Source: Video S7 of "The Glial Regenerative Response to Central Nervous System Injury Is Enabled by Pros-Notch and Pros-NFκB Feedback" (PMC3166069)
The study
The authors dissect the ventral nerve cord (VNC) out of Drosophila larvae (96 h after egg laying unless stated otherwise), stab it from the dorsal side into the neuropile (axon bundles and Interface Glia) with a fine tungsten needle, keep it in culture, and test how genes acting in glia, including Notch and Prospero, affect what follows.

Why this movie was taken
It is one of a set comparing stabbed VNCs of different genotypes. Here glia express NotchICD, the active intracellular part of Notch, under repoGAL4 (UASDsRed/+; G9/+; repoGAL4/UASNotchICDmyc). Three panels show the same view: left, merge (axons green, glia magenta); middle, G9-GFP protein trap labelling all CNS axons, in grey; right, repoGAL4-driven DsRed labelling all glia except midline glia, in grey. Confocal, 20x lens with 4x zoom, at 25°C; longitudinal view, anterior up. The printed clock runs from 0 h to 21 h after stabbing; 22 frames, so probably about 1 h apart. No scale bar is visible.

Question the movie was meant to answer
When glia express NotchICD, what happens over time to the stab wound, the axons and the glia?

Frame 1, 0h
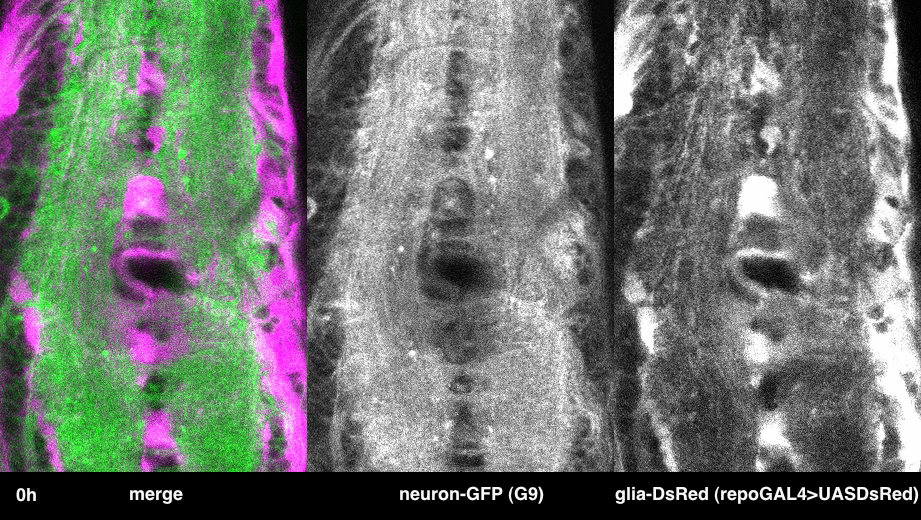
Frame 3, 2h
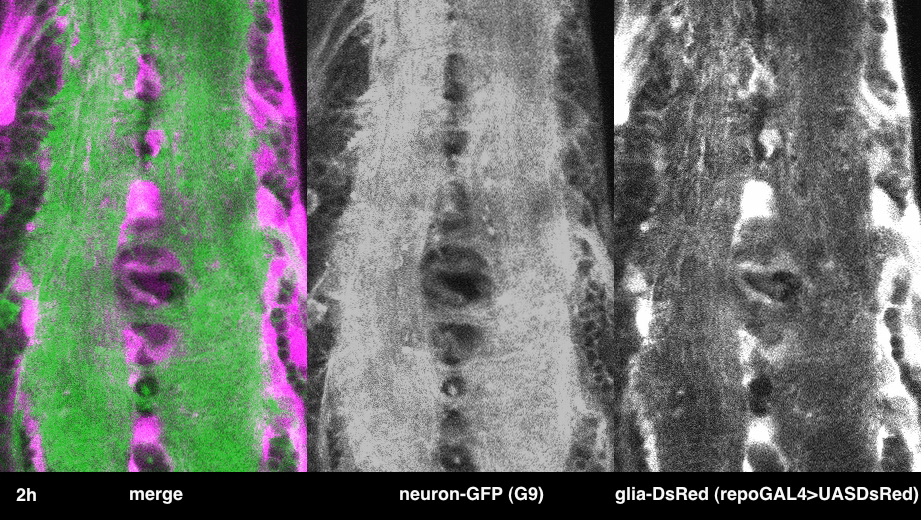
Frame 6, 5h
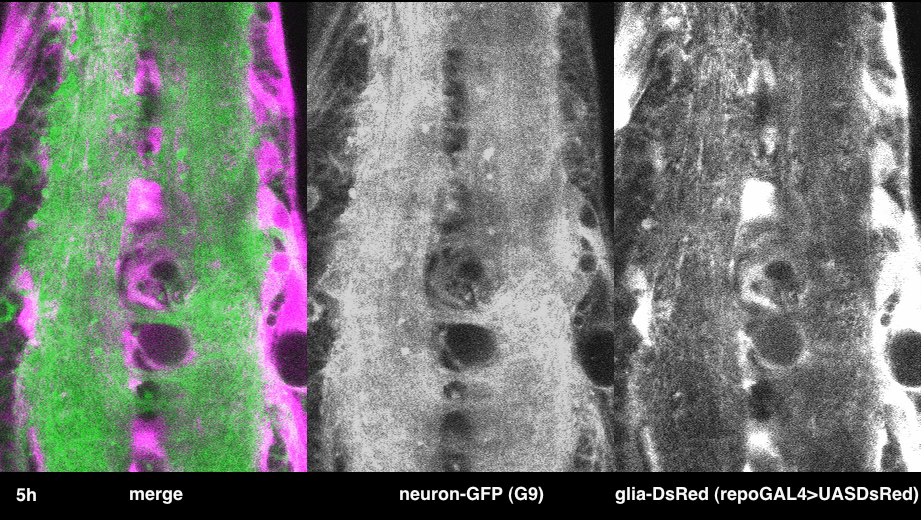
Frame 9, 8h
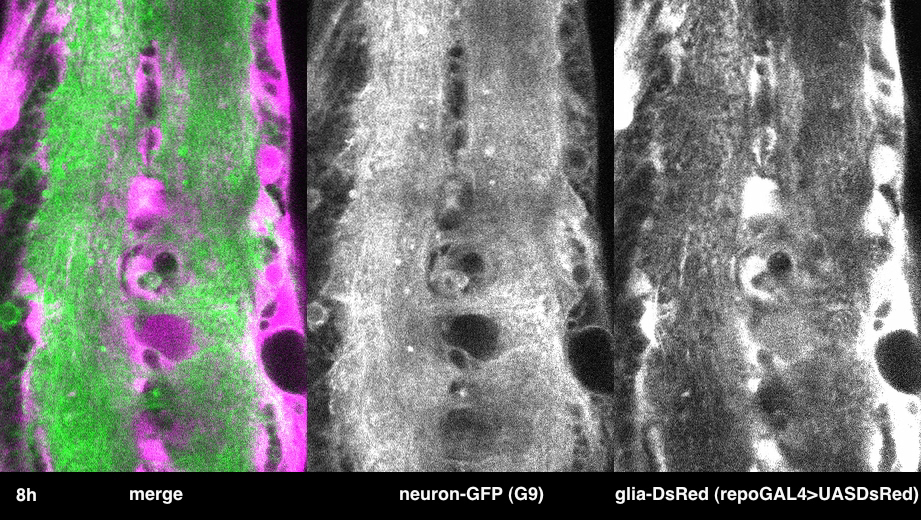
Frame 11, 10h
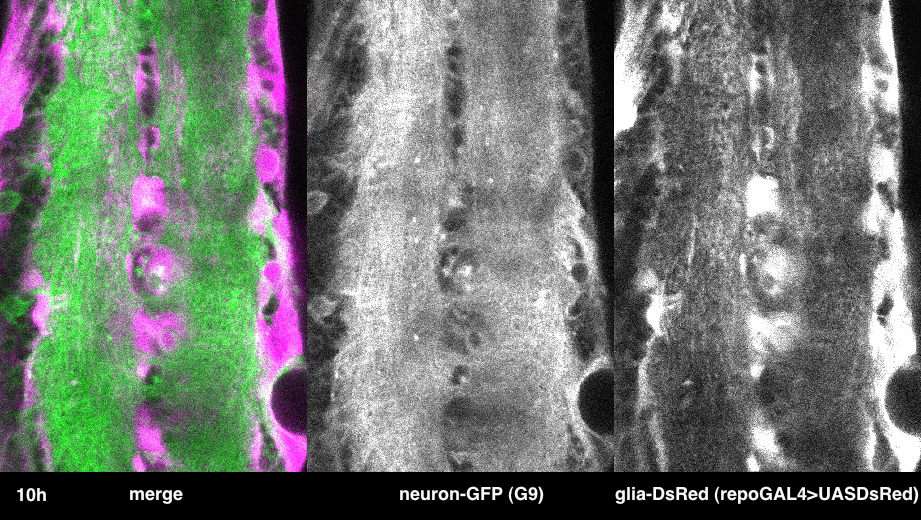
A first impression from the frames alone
One vacuole fills evenly with glial DsRed just before collapsing, while a neighbouring one stays dark and persists. Seen: the posterior midline space swells into a smooth sphere with G9 low throughout. Its interior DsRed rises evenly until it matches or exceeds the neuropile at 8 h, and the sphere is gone by 9 h, replaced by compact, strongly labelled glia. The lateral vacuole stays dark in both markers and does not collapse over the same hours. Inference: the midline fluid may lie inside a swollen glial process that later loses water and concentrates its DsRed, whereas the lateral fluid is extracellular or in an unlabelled cell. Leakage of DsRed from damaged glia is the main alternative. Reversible glial swelling as a stage of wound closure is not described in the background.

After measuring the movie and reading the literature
Injury hole fills with glial label, then closes
In one injured fly nerve cord a hole beside the wound takes up a glia-made red protein almost evenly over about two hours and is then gone, as the authors already illustrated, but in their other movies some red-filled holes stay open and some holes close without filling.

The mechanism is untested: there is no stack, extracellular dye or membrane marker, so the movie cannot say whether the red material is inside a glial cell, above or below the hole, or in extracellular fluid. What is seen is one hole in one cord.

A midline hole lacking axon label grows from 4 to 7 h, shrinks a little at 8 h and is gone at 9 h. Glial DsRed inside is 85-87 from 4 to 6 h, 104 at 7 h and 152 at 8 h, above the neuropile (126) only then; axon label stays low. The signal is nearly featureless. At 2-3 h, however, the small hole already read 102-106, so the rise is only the later part. A lateral vacuole surrounded by bright glia stays dark at 46-55, though it slides along the image edge. At 9 h posterior tissue moves 5-7 px forward while anterior tissue stays still, and bright compact glia occupy the site. This suggests real closure; local focus change remains possible.

The first reader's idea, a swollen glial process losing water and concentrating its DsRed, does not explain the rise. From 5 to 7 h the hole grew while DsRed also rose; a fixed pool would have fallen to about 66-73, not reached 104. Estimated content doubles before shrinkage (assuming linear display and a sphere). Label is apparently added, by ingrowth, flow or leakage. Leakage gains some support from red signal in the neighbouring neuropile that rises to 8 h and then falls.

The sequence is not a rule. Of nine holes followed in Videos S7, S2 and S5, six filled; four of these were then gone and two stayed open: a wild-type hole that reached 102 and lost its label, and a Notch-ts sphere that stayed evenly red from 12 to 17 h. Two others went without filling. Filling therefore occurs without NotchICD and does not reliably predict collapse. Slow even filling before loss was seen in one of nine.

The authors already show the central event. Fig 10E arrows this hole, magenta at 8 h and gone at 13 h; Fig 10F shows a wild-type example, and the text cites this video for DsRed+ processes in vacuoles correlating with repair. The panels are projections. A later paper reports holes invariably filled by glial processes after crush. What remains new is small: the kinetics of one hole and filled holes that stay open. Glial filling is the best explanation (about 0.5); a swollen glial compartment is possible (about 0.15).

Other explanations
1) Glial cytoplasm above or below the hole, seen through a thick slice or projection: about 0.3. For: Fig 10 legend says its panels, taken from these videos, are projections; neighbouring neuropile DsRed also rises; bright midline glia adjoin. Against: sharp edge matching the G9 hole, flat profile. Not excluded. 2) DsRed leaking from damaged glia into extracellular fluid: about 0.2. For: nearly featureless signal; glial death in the paper; ring of right neuropile rises 113, 119, 122, 135 (frames 6-9) then falls to 109 and 94, as a dispersing pool might. Against: strong compact DsRed remains in place; the lateral vacuole stays at floor beside very bright glia. Not excluded. 3) Focus change producing the disappearance only (may coexist with any of the above): about 0.1-0.15. For: mid-anterior DsRed correlation drops to 0.73 and G9 to 0.87 at frame 10. Against: anterior correlations 0.94-0.95, tissue converges on the site. 4) Gain, bleaching, bleed-through or saturation as main cause: rejected.

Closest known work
Nearest: PMC3166069 (source, opened): the same event shown and read as glial filling and repair; lacks intensity kinetics and any test of inside versus outside a glial cell. PMC5004445 (opened by keyword): after crush, neuropile holes 'invariably filled' by GS2+ glial processes, fixed tissue; same biology, no graded even fill. PMC6419527 (opened by keyword): review, glia engulf and dissolve vacuoles. PMC9870106 (opened by keyword): glia-controlled extracellular edema in fly peripheral nerves; fluid, not wound holes. PMC11487088 (abstract only): zebrafish brain wound closes by tissue contraction. PMC3168872 (listing only): news item. Left as new: kinetics in one hole, and filled holes that stay open (2 of 6 followed).

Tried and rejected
Gain or bleaching (left neuropile and lateral vacuole flat); bleed-through (G9 flat while DsRed rises); saturation (0 inside, frames 5-9); panel misalignment (offsets 307 and 614 px); whole-field drift (anterior shift 0 at frame 10); fixed DsRed pool diluted then concentrated. Set aside: S5 cortical sphere near 248,250 (DsRed 60 to 199, stays), probably a labelled glial cell body. Automatic tracks in a check that jumped between holes were not used; S2 right and S5 cases were checked by eye; the S2 left and midline cases rest on checks. Measurements against my reading: early DsRed 102-106 (frames 3-4), about 11% rise elsewhere at frame 9, right-neuropile ring rise and fall, midline correlation drop at frame 10, 2 of 6 filled holes that stayed open, 2 holes lost without filling.

